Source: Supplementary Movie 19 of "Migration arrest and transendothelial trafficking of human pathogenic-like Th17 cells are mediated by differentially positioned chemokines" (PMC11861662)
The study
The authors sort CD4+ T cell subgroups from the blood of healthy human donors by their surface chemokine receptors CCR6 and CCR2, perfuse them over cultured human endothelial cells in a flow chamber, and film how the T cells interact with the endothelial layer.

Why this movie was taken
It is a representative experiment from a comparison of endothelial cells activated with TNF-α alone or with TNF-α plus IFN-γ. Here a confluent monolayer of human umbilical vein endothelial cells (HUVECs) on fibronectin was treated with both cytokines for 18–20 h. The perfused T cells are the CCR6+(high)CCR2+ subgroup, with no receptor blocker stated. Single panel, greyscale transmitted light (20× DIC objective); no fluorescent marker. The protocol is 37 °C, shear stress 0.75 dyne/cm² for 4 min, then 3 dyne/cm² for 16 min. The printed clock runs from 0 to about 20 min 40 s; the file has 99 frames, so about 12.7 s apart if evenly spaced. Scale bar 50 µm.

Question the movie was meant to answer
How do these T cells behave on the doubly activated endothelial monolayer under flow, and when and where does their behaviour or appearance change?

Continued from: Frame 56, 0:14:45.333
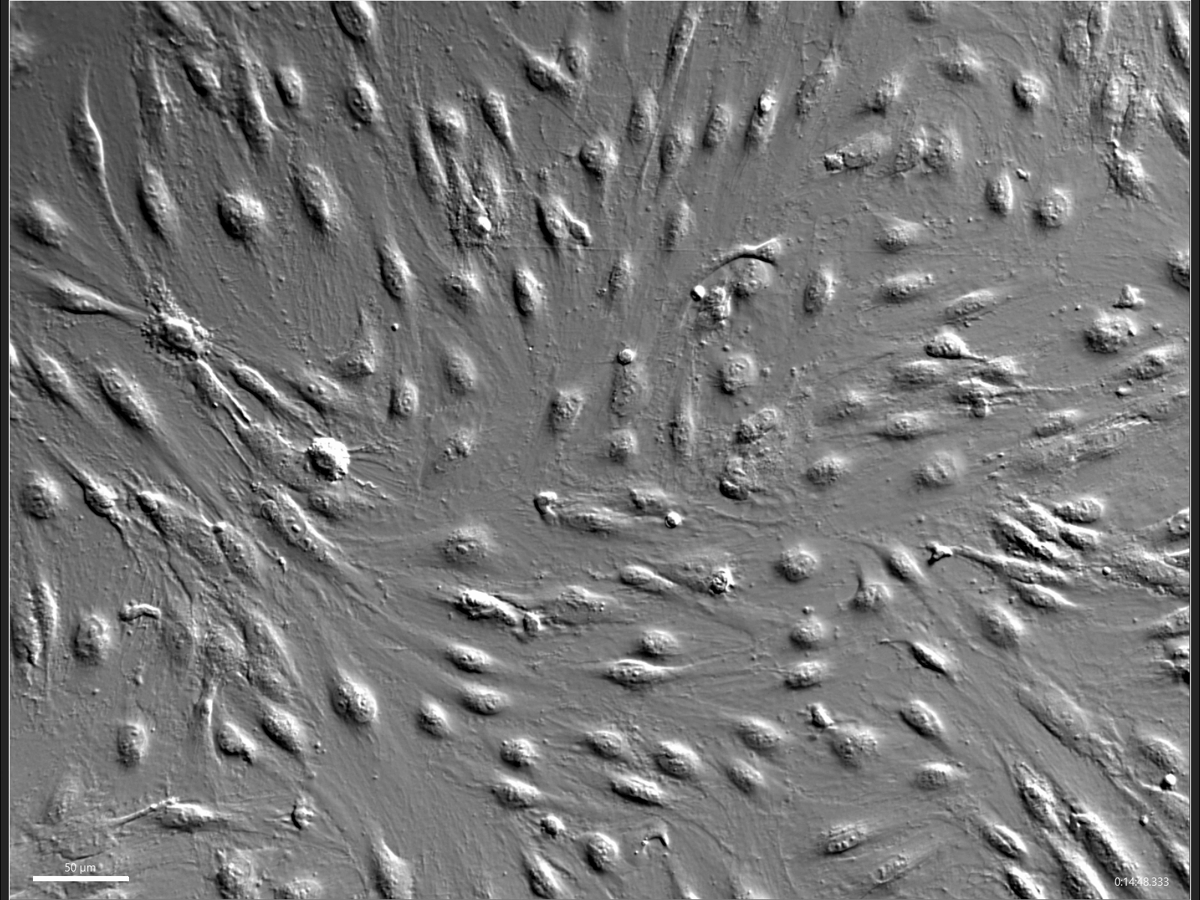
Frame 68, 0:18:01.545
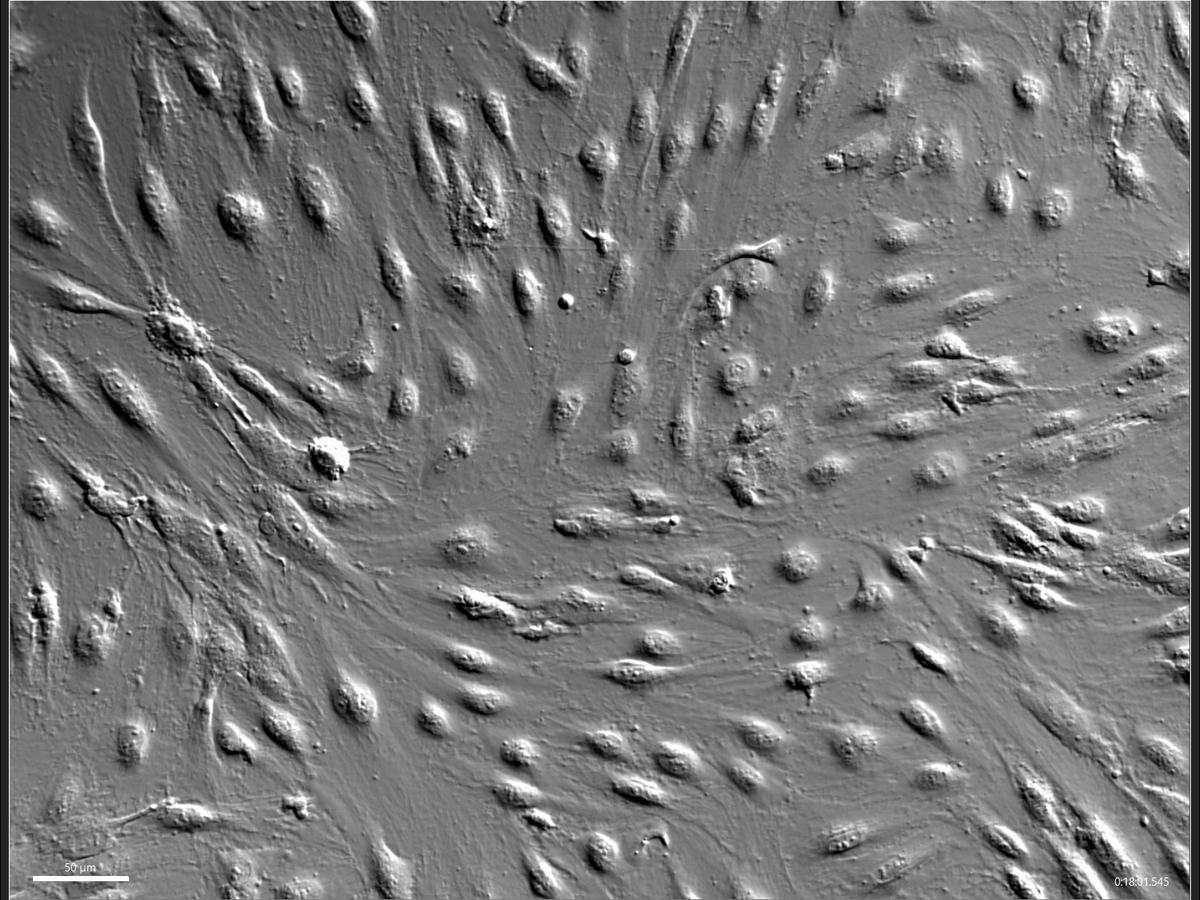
The arrested T cells keep leaving one endothelial cell for another, one more appears to be crossing, and one rolling cell nearly stops. Against a central endothelial body, a T cell's low lobe spreads from about 16:44 while its bright knob shrinks beside it. This division between a raised rear and a low front fits a cell partway through the layer, though a flattened front on the surface is not excluded. Another T cell at the opposite end of that body loses most of its relief and is a weaker candidate. The bundle T cell slides out beside its endothelial nucleus as a flat, sharply outlined disc, still never raised, which strengthens the case that it lies beneath.

The rolling newcomer slows from about 1 µm/s to almost nothing over roughly 70 µm, still smooth and round. It has probably gained integrin bonds, but this cannot yet separate arrest from a long pause. Another round cell passes the lower right in one short burst and is gone, so capture remains selective.

The lower-right T cell crawls to the next endothelial body and overlaps it, leaving a narrow tail outside, probably a uropod. The bundle-tip cell draws in its fork, then reaches across to its neighbour. The far-right cell continues upstream. The earlier cell on granular endothelium elongates and regains bright edges, which weakens it as a crossing candidate.

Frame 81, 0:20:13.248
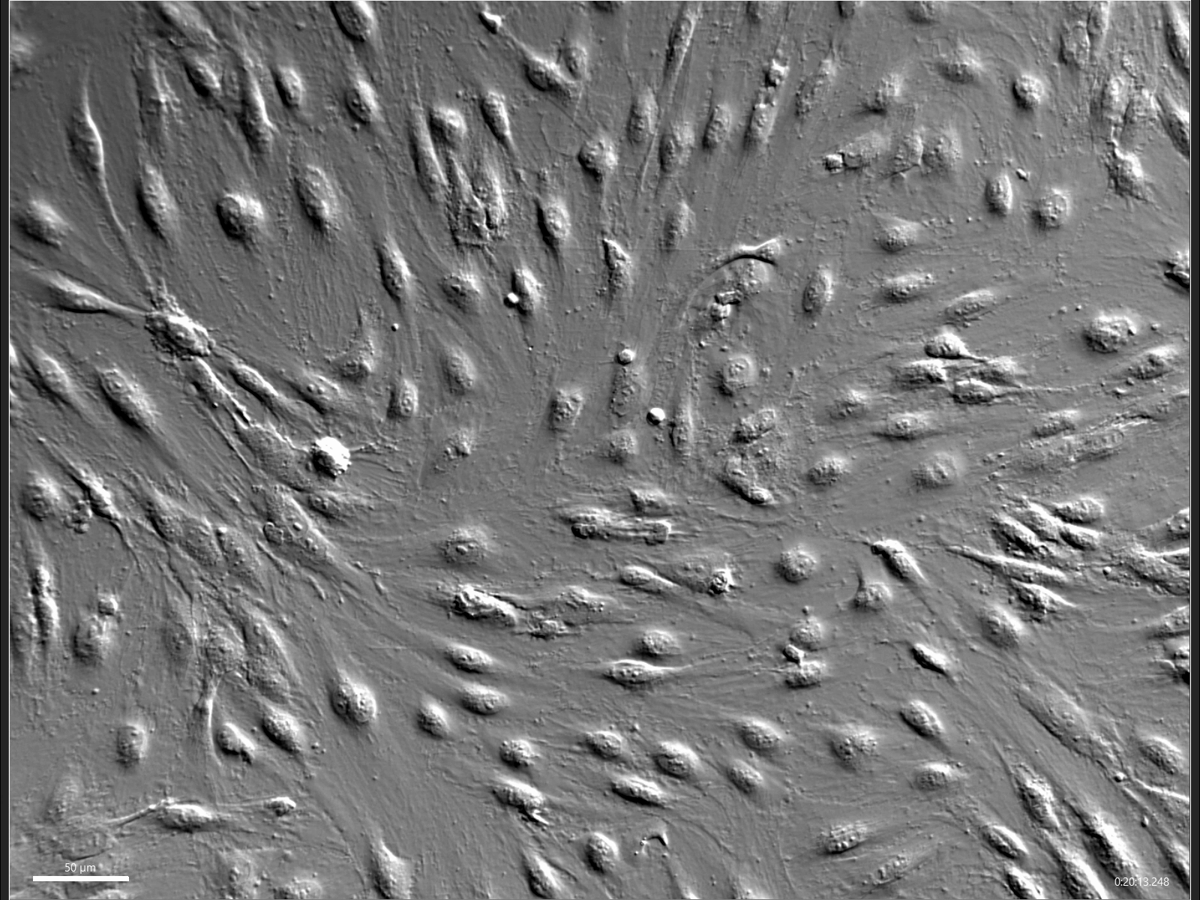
Capture and migration continue in parallel at high shear, and another T cell probably completes its crossing. Against the central endothelial body, the remaining bright knob shrinks to a dot and is gone by about 18:33, leaving a low, rounded outline that keeps spreading and does not rise again. Taken with the low lobe that preceded it, this fits a cell body following its front through the layer, although depth is not measured.

A new round T cell enters from the upstream side and covers roughly 230 µm within about a minute, with the first step near 8 µm/s and each later one shorter. It stays round, so it probably rolls while accumulating integrin bonds. The earlier round newcomer creeps about 28 µm downstream to the next endothelial body.

The lower-right T cell draws in its tail and emerges as a compact knob at the opposite edge of its endothelial body; it has probably passed over or under it. The bundle-tip cell reaches its neighbour and blends into a smooth, elongated profile. Nearby nuclei keep their relief, which favours flattening or entry beneath the layer over defocus, but that cell alone does not show which. The bundle T cell stays flat beside its endothelial nucleus.

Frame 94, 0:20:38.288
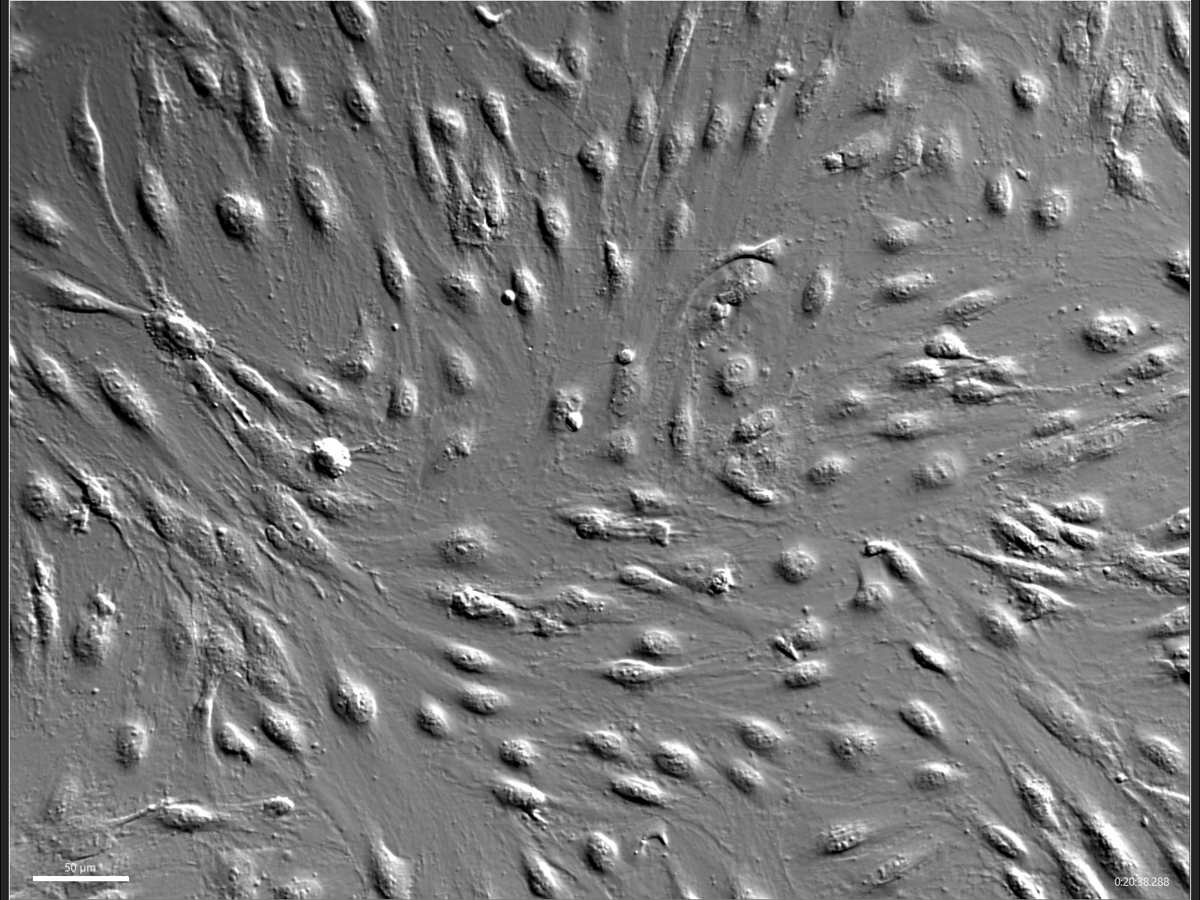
The endothelium slows the newest rolling T cell without stopping it for good. The frames now come about 3.4 s apart, then 0.4 s apart from 20:36, fine enough to show it rolling in unequal steps. It moves slowly at first, bursts downstream between endothelial bodies at about 4 µm/s, then brakes against the next body. It covers about 43 µm in 25 s, and nearly all of that comes before it touches this body, where it creeps only a few µm. Local adhesion molecules or chemokine may have strengthened its bonds, though the raised endothelial body could also slow it. It is still round, and such a short stay cannot separate arrest from a pause. The earlier newcomer hardly moves.

Polarised T cells remodel just as quickly. The lower-right cell changes from a compact knob to a forked, angular shape, and the bundle-tip cell pushes a knob out beyond its endothelial neighbour. That re-emergence weakens it as a crossing candidate. The T cells that earlier drained into low outlines, beside the left bundle and at the centre, stay low, which keeps them the most probable crossings.

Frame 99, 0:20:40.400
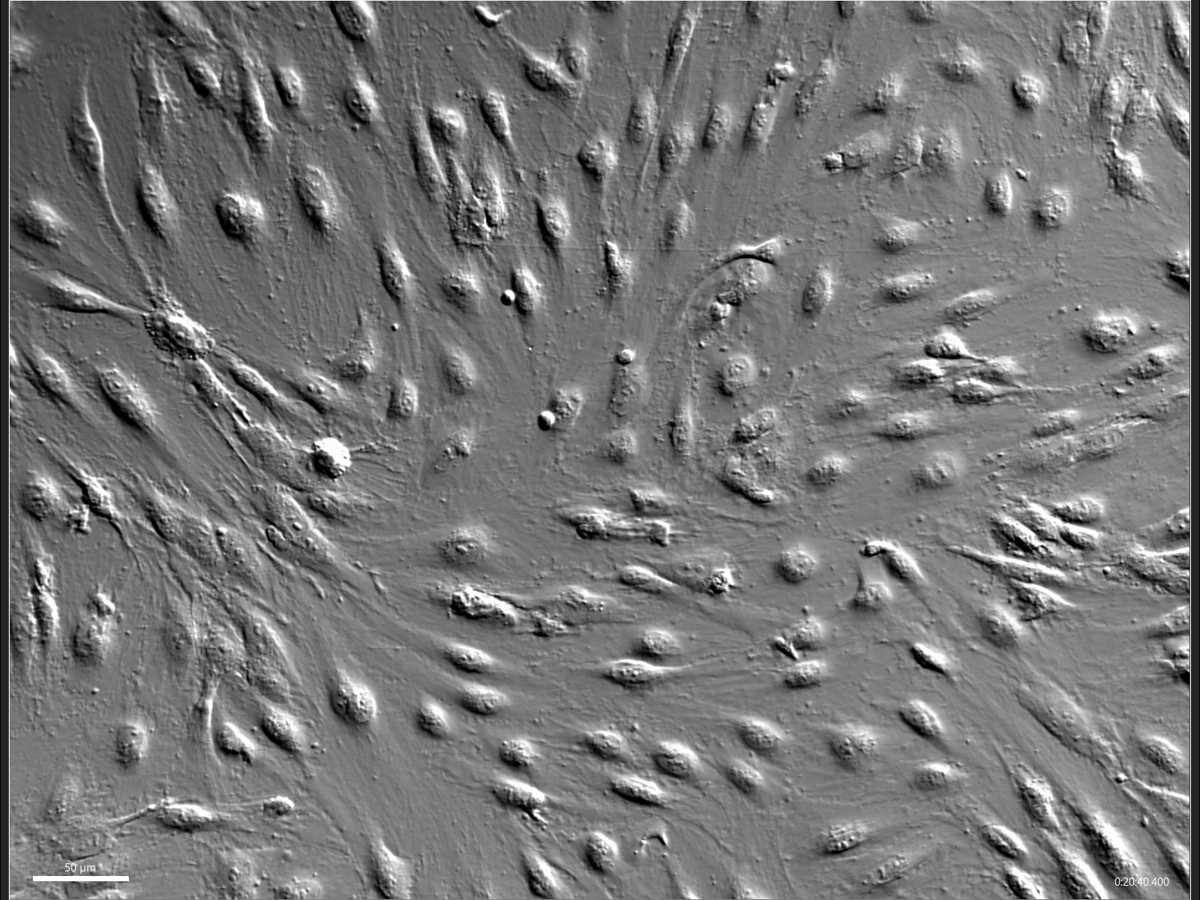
The rolling T cell breaks free of the endothelial body that had slowed it, so its near-stop was a pause in rolling. Within about 2 s it passes over or along that body and reaches its downstream edge, covering roughly 14 µm. It accelerates to about 10 µm/s, then slows again to around 3 µm/s at the far margin, still round. This stop-and-go motion under steady shear fits short-lived bonds, probably selectin or α4-integrin/VCAM-1, breaking and re-forming without enough integrin activation for firm arrest. The raised endothelial surface could also contribute to the uneven speed.

The other attached T cells, including the earlier round newcomer and the polarised bundle-tip and lower-right cells, hold their places and shapes. Two seconds is too short to judge crawling, but it separates their firm adhesion from rolling. The movie ends with rolling, adherent and low, probably crossed T cells side by side on the activated endothelium.

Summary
Cytokine-activated endothelium captures T cells from flow, and their adhesion then progresses unevenly from labile rolling to firm arrest, polarisation, crawling and, for several, probable crossing. In other work, selectins, VCAM-1, ICAM-1 and chemokines drive these steps; none is labelled here. The layer has no clear arrivals at 0:00, about ten attached T cells by 2:09 and about twenty lymphocyte-sized cells by 3:45, some not yet proven arrested. Early cells already crawl at low shear. Around the scheduled shear step at 4:00, several round cells leave while most irregular ones hold. From about 4:50, individual T cells draw in a bright knob at one endothelial site while a low outline spreads beside it: next to the left spindle bundle (4:50–6:09), left of centre (9:24–11:30), at the far left (9:57–11:00) and at the centre (16:44–18:33). Others flatten and later re-emerge, so flattening alone is reversible. Occasional newcomers still roll, with pauses, at about 1 µm/s and in bursts to about 10 µm/s, up to 20:40. Capture, crawling and crossing therefore run in parallel rather than as one synchronised wave.

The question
These T cells attach within the first minutes, mostly resist the shear increase (3:45 versus 4:33), then polarise and crawl (2:09–12:21). A minority roll, including one near 7 min and the newcomers at 12:21–14:48 and 18:48–20:40. Their appearance changes mainly beside or over endothelial cell bodies, where bright, raised T cells become low outlines. At least four do so by a knob shrinking into a low outline over one to two minutes, which is best explained by transendothelial migration; the one beside the left bundle is strongest, because it stays flat until the end. DIC relief cannot measure depth, and published scoring prefers phase contrast and warns that merely flattened cells turn bright again (PMC9254146), as the lower-right and bundle-tip cells do here. Without matched TNF-α-alone, other-subgroup or blocked counts, the movie cannot assign behaviour to IFN-γ, CCR6 or CCR2.

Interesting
First, an endothelial cell in the left spindle bundle blebs from about 1 min and stays rounded and tethered to the end; another there retracts into a star shape by 4:33. The change is clear, its cause is not: cytokine-sensitised apoptosis, contraction or, for the rounded cell, mitosis. Caspase and DNA reporters, with a no-T-cell flow control, would test this.

Second, rolling T cells pause near endothelial bodies and then burst onward (20:13–20:40). Patchy adhesion molecules or raised surface could cause this. The pauses are clear, but the link to bodies rests on few tracks. Faster imaging with labelled E-selectin and VCAM-1, topography measurements and α4-integrin blockade would separate these.

Third, one T cell creeps about 17 µm upstream (12:21–14:48) and continues by 18:01, possibly by LFA-1/ICAM-1 guidance, which CD4+ T cells use on cultured HUVECs (PMC6527389). I am moderately confident of the direction, less of the mechanism. Flow reversal and LFA-1 blockade could test it.

